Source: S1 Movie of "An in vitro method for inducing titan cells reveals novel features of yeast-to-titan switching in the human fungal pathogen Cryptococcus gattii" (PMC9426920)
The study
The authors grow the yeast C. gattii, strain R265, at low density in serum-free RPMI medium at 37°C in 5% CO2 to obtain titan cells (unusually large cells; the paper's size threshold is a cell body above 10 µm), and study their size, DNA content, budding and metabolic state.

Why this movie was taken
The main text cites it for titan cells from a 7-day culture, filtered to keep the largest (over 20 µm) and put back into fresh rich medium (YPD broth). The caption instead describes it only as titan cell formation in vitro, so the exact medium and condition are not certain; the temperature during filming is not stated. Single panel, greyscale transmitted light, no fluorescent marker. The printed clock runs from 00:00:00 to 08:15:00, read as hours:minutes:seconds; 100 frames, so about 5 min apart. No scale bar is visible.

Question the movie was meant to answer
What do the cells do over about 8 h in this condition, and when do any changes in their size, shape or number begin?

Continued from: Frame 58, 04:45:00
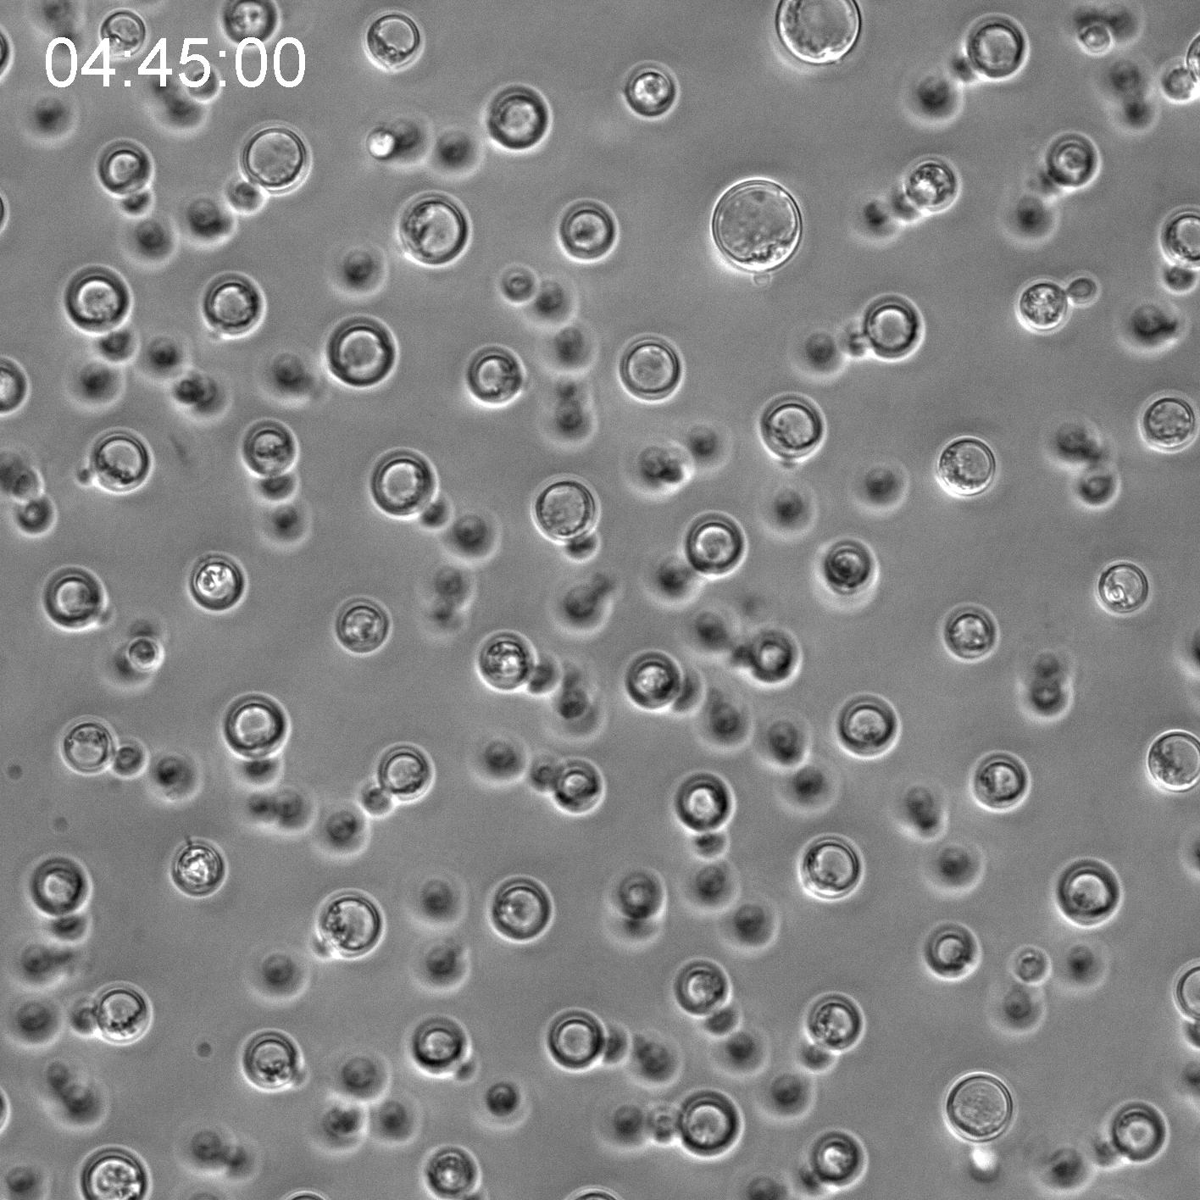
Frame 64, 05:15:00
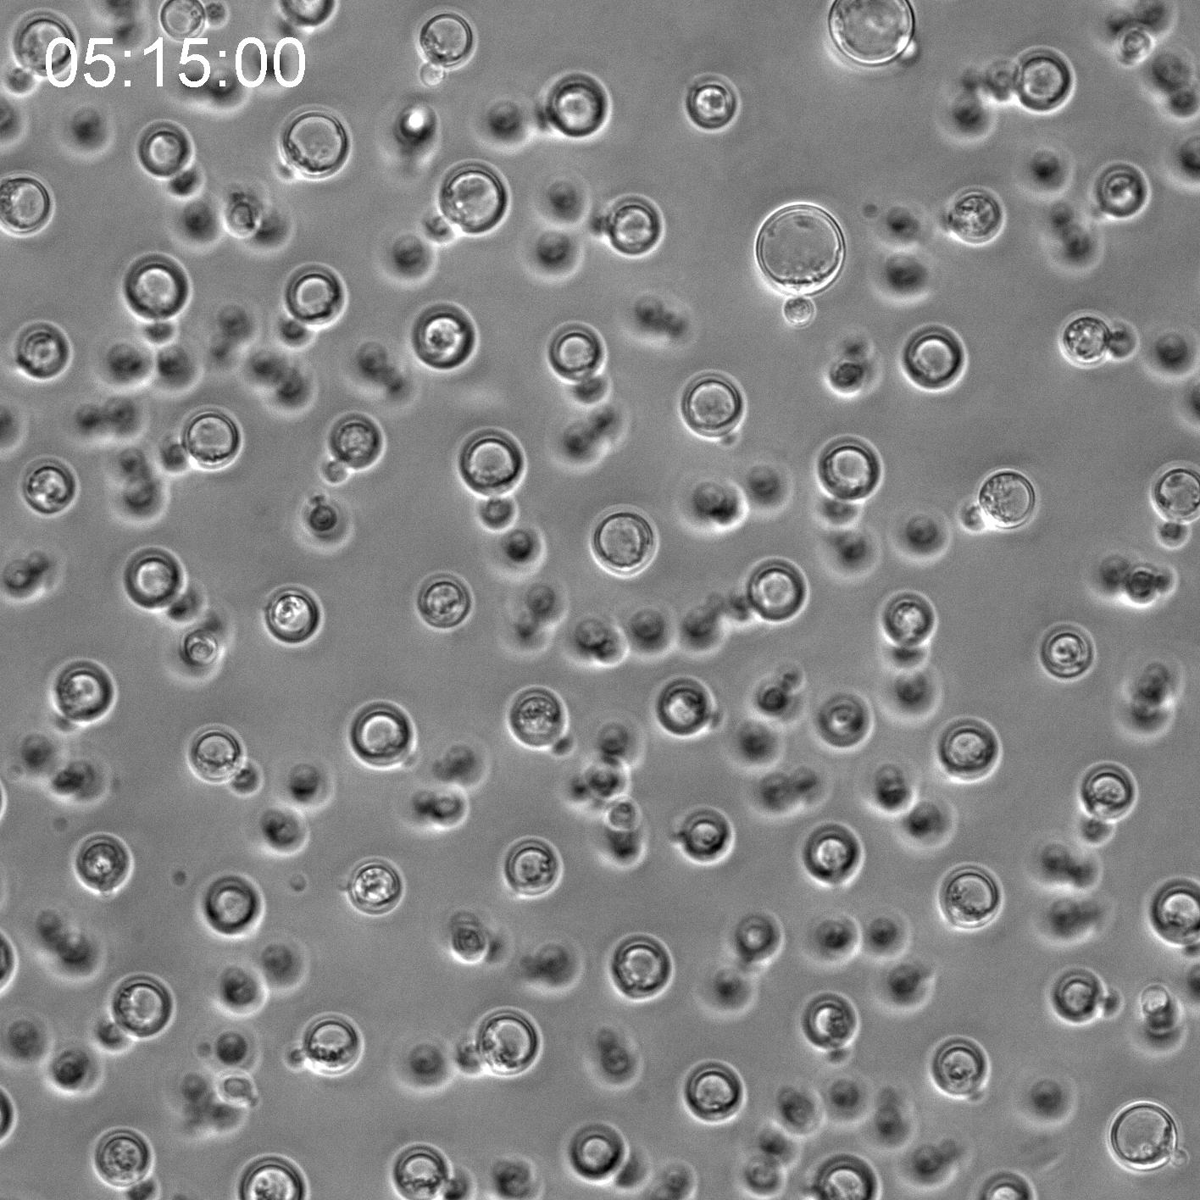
The widest cell has re-entered the budding cycle: its minute projection has grown into a rounded bud about a third of the mother's width by 05:15, joined at the same site. The earlier possibility of arrest is therefore ruled out; this cell was lagging. The mother's own width barely changes, so visible growth is concentrated in the bud, which still holds only about 4% of her volume if both are spherical. Her interior is clear again, with granules near the neck, perhaps because the vacuole has shifted or organelles are moving toward the bud, though rotation or focus could produce the same look. Two other large cells now carry small projections, fitting a delayed start in big cells.

Smaller mothers keep cycling. One loses its attached bud between 05:05 and 05:15, adding to two free cells already beside it. Several daughters bear smaller bodies of their own, strengthening the case for second-generation budding.

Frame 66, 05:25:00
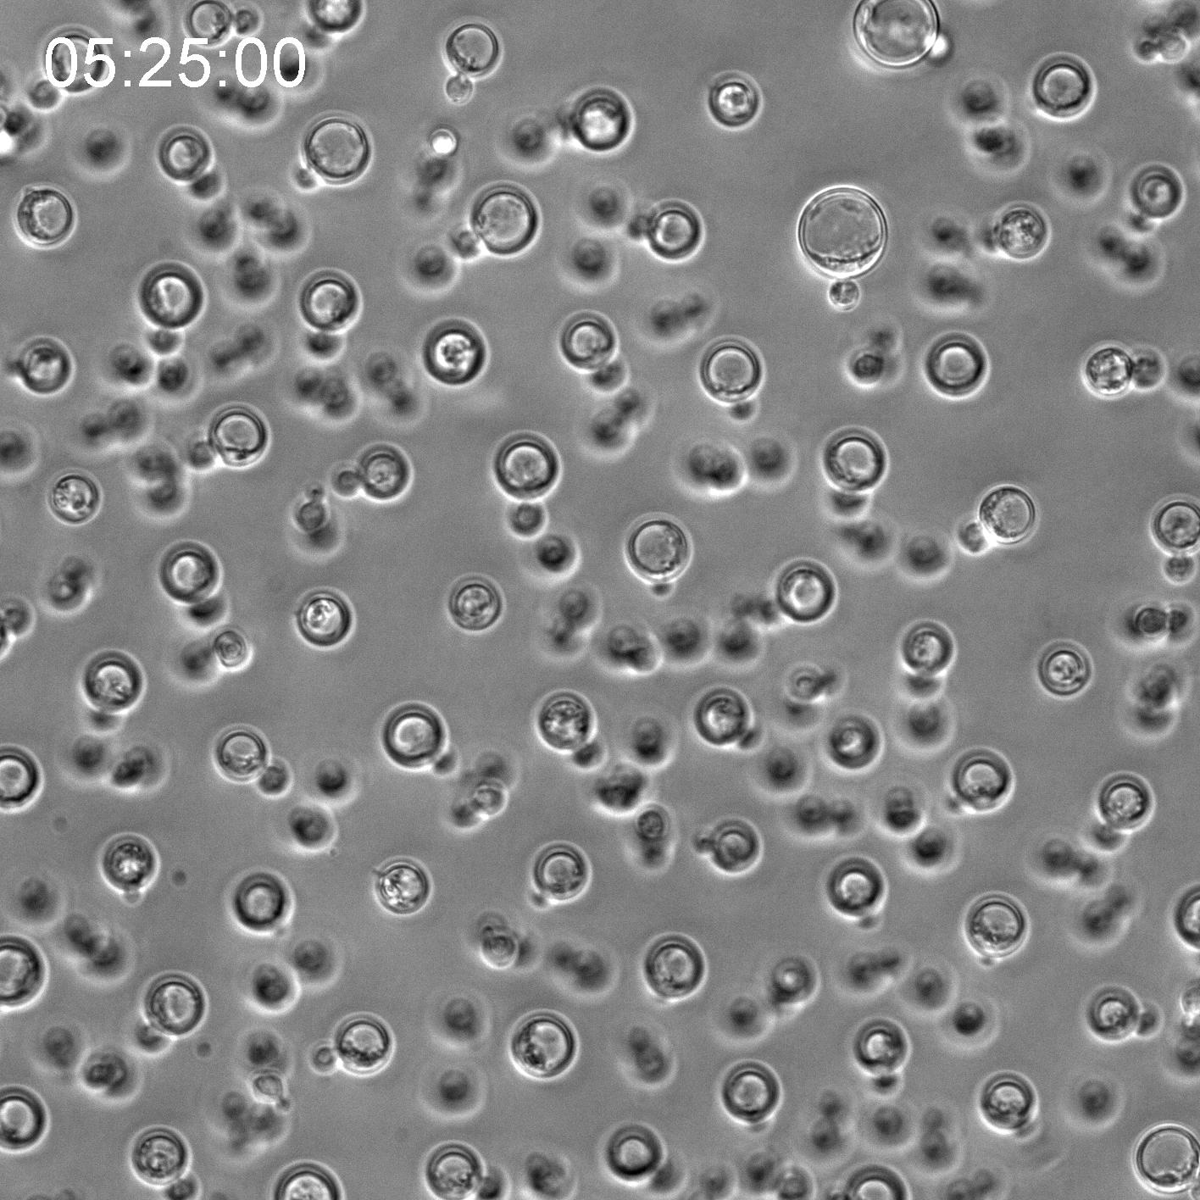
Budding is proceeding as separate, unsynchronised cycles: within these ten minutes some mothers start buds while others finish them. One fairly large, clear cell has a smooth edge at 05:15, a faint bump at 05:20 and a distinct small bud at 05:25, so visible emergence takes only minutes once a wall site is chosen. Small bumps also become clearer on several medium-sized neighbours.

Two other mothers release daughters between 05:15 and 05:20. Each had one attached bud and one free daughter, and then has two free cells beside it and a bare edge. Such an abrupt gap fits final digestion of the wall joining the pair, after the slower growth of the bud.

The widest cell and its bud barely change in size. Granules remain in a crescent beside the neck through all three time points, which makes a focus artefact less likely; probably the vacuole fills the rest of the mother and confines cytoplasm there, perhaps aiding supply to the bud.

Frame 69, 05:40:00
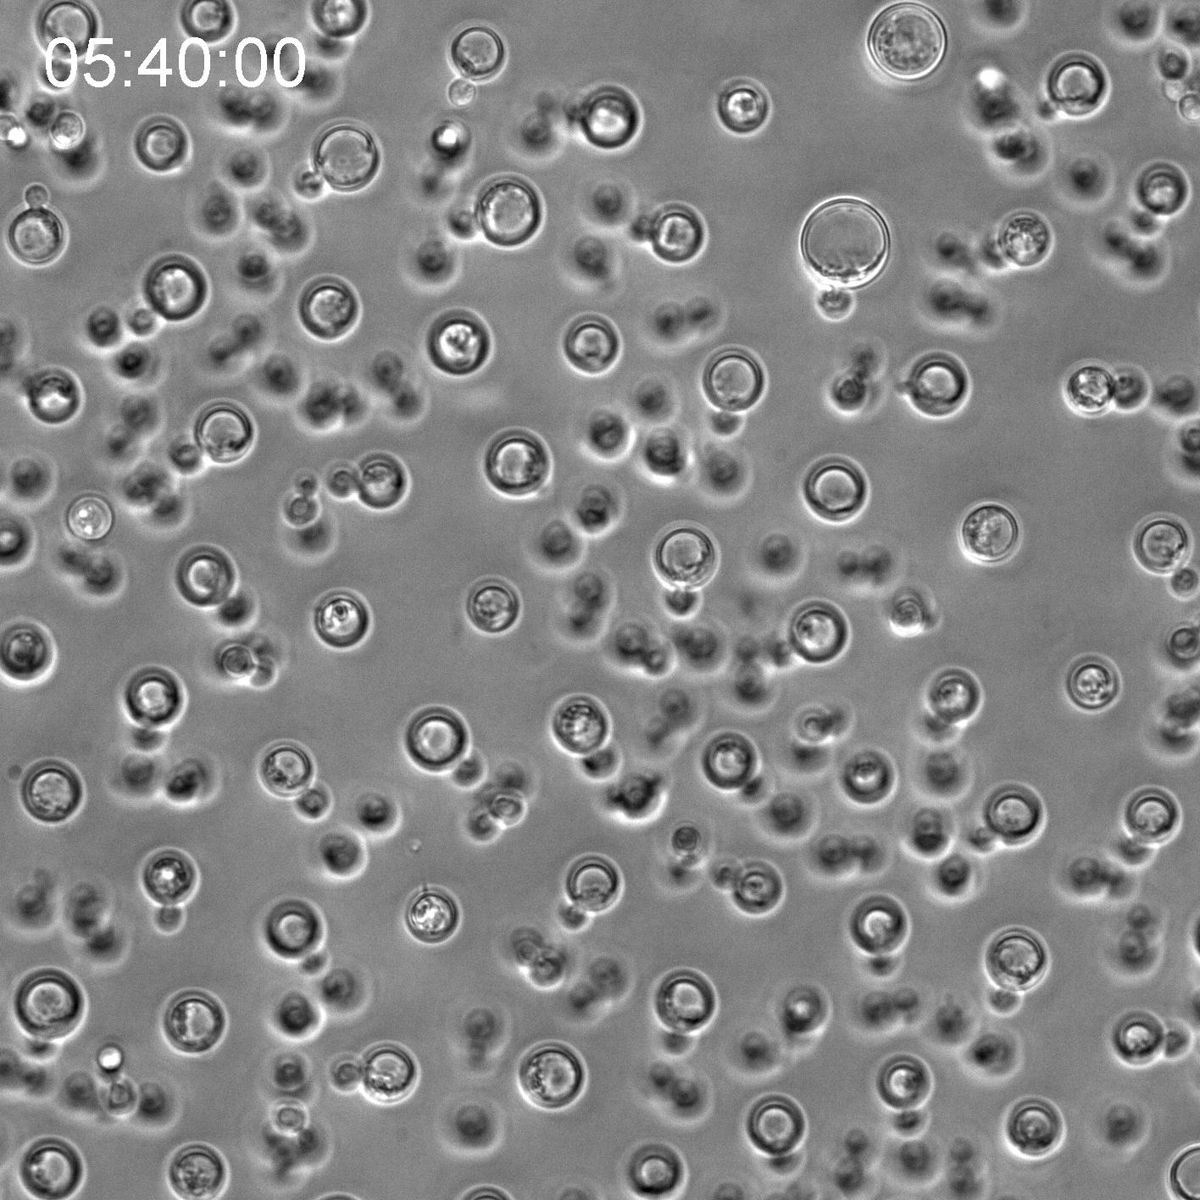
Budding is near its height, with release and bud growth running side by side: at 05:35 nearly nine in ten of two dozen mothers that can be followed carry a bud. At least four medium-sized mothers that carried buds at 05:25 have bare edges by 05:40, with free small cells nearby. One keeps its bud until 05:35, then its probable daughter lies over a cell-width away at 05:40. Neck digestion probably frees the daughters, and liquid movement then carries them off.

The fairly large, clear cell whose bump appeared at 05:20 now has a bud nearly half its width, while its own width hardly changes, so new wall and membrane are going almost entirely to the daughter.

Large cells can probably release daughters too: the second-widest loses its attached body between 05:35 and 05:40, and a small free cell then lies a little way off. Its interior looks granular afterwards, perhaps because it rotated. The widest cell keeps its bud, which is only slightly larger; the granular crescent by the neck has thinned, weakening the idea that it steadily supplies the bud.

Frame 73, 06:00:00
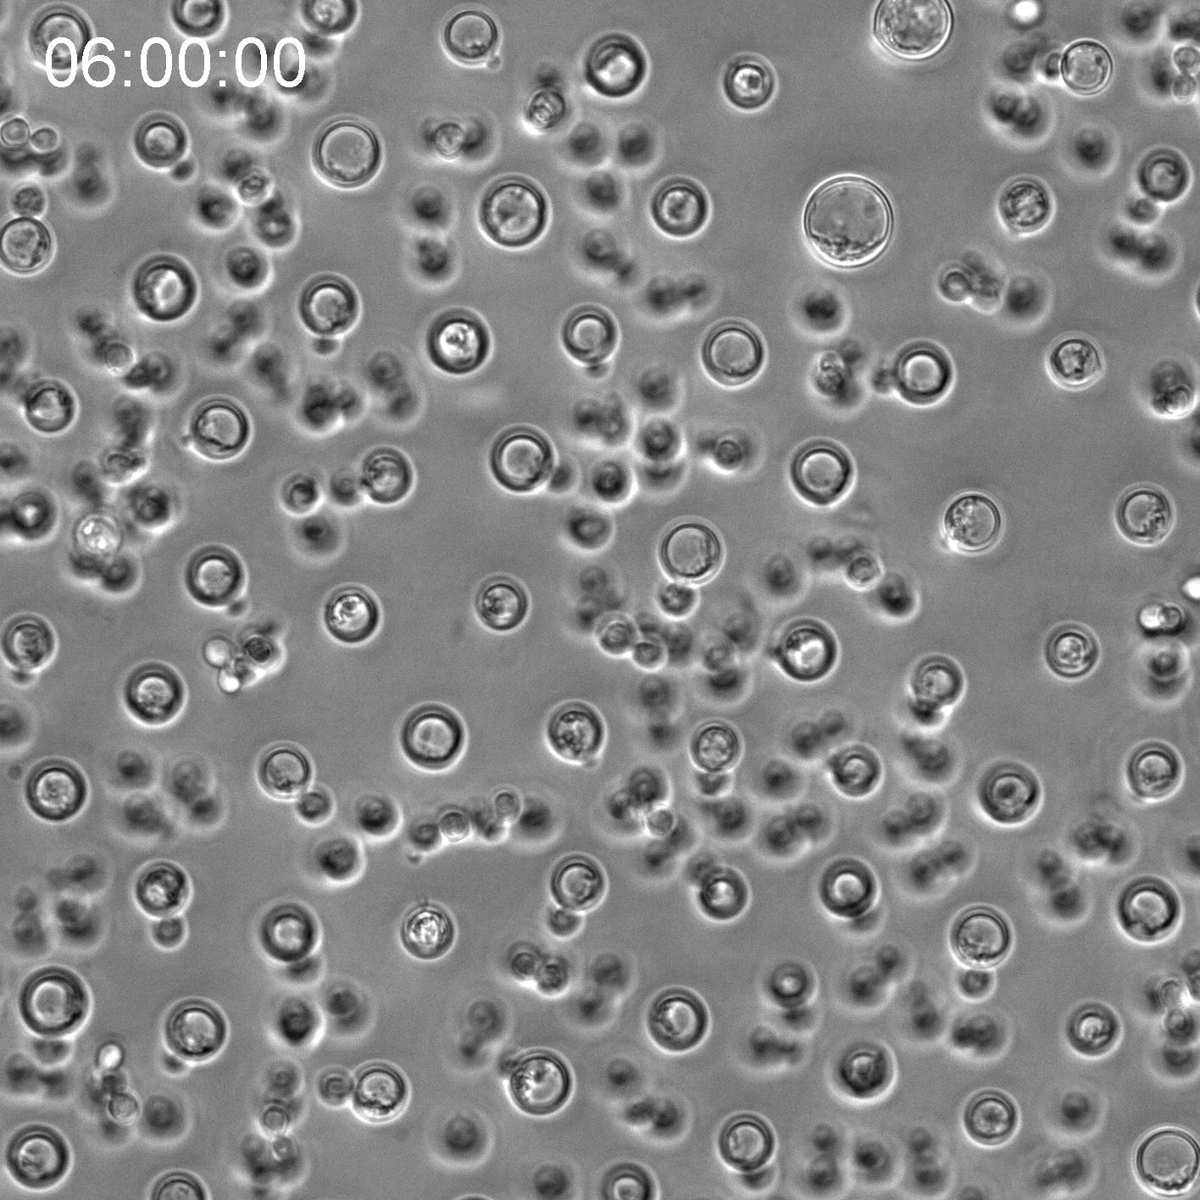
The widest cell has now completed a full budding cycle: it carries its bud until 05:45, loses it by 05:50, and by 06:00 a small, out-of-focus body, probably the daughter, lies clear of its bare edge. From the first nub at about 04:40, that took 65 to 70 minutes, so this cell's delay lay mainly in starting to bud. Its width is essentially unchanged, and the daughter left at little over a third of it. The granular crescent on the budding side remains after release, so it is not just transport into an attached bud; a large vacuole probably still confines cytoplasm there.

Many medium-sized and fairly large mothers also shed buds, while others with bare edges at 05:40 now bear small new ones. Mothers that can be followed take roughly 50 to 80 minutes from one release to the next, so the widest cell's cycle is of the same order. One mother loses its neighbouring body and shows a pointed bump on the same side by 05:55, supporting rapid reuse of one wall site. More small cells form pairs and short clusters, consistent with daughters multiplying too, although drift can also gather them.

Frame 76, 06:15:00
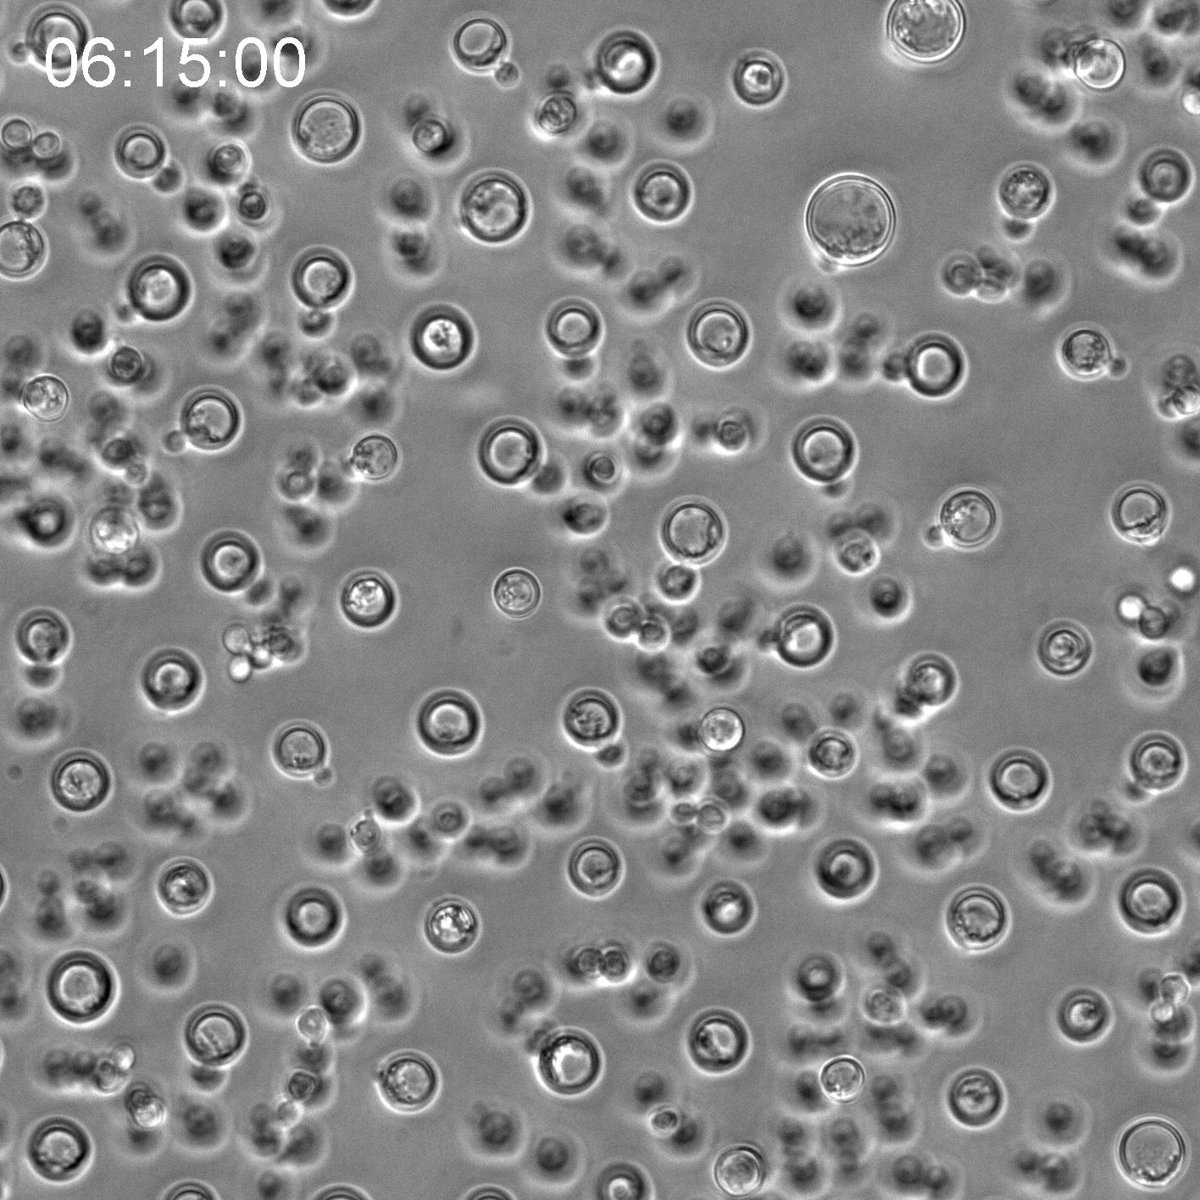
The widest cell has probably begun a second bud: a faint, blurred projection sits on its edge at 06:15, on the side that released the previous daughter. It is much smaller than that daughter, so it is unlikely to be the daughter drifting back, but one faint frame needs confirming. If real, this giant cell restarted about 25 minutes after release, and roughly 90 minutes separate its two bud emergences, so its cycle is not much slower than its smaller neighbours' once started.

Medium-sized mothers stay out of step. Several bumps seen at 06:00 become clear round buds by 06:15, with little change in maternal width, as expected of wall growth focused on one site. At least four other mothers lose attached buds, two by 06:05 and two more by 06:10, probably as enzymes cut the septum. One small free cell shows a still smaller body beside it at 06:15, perhaps its own bud, though overlap could look alike.

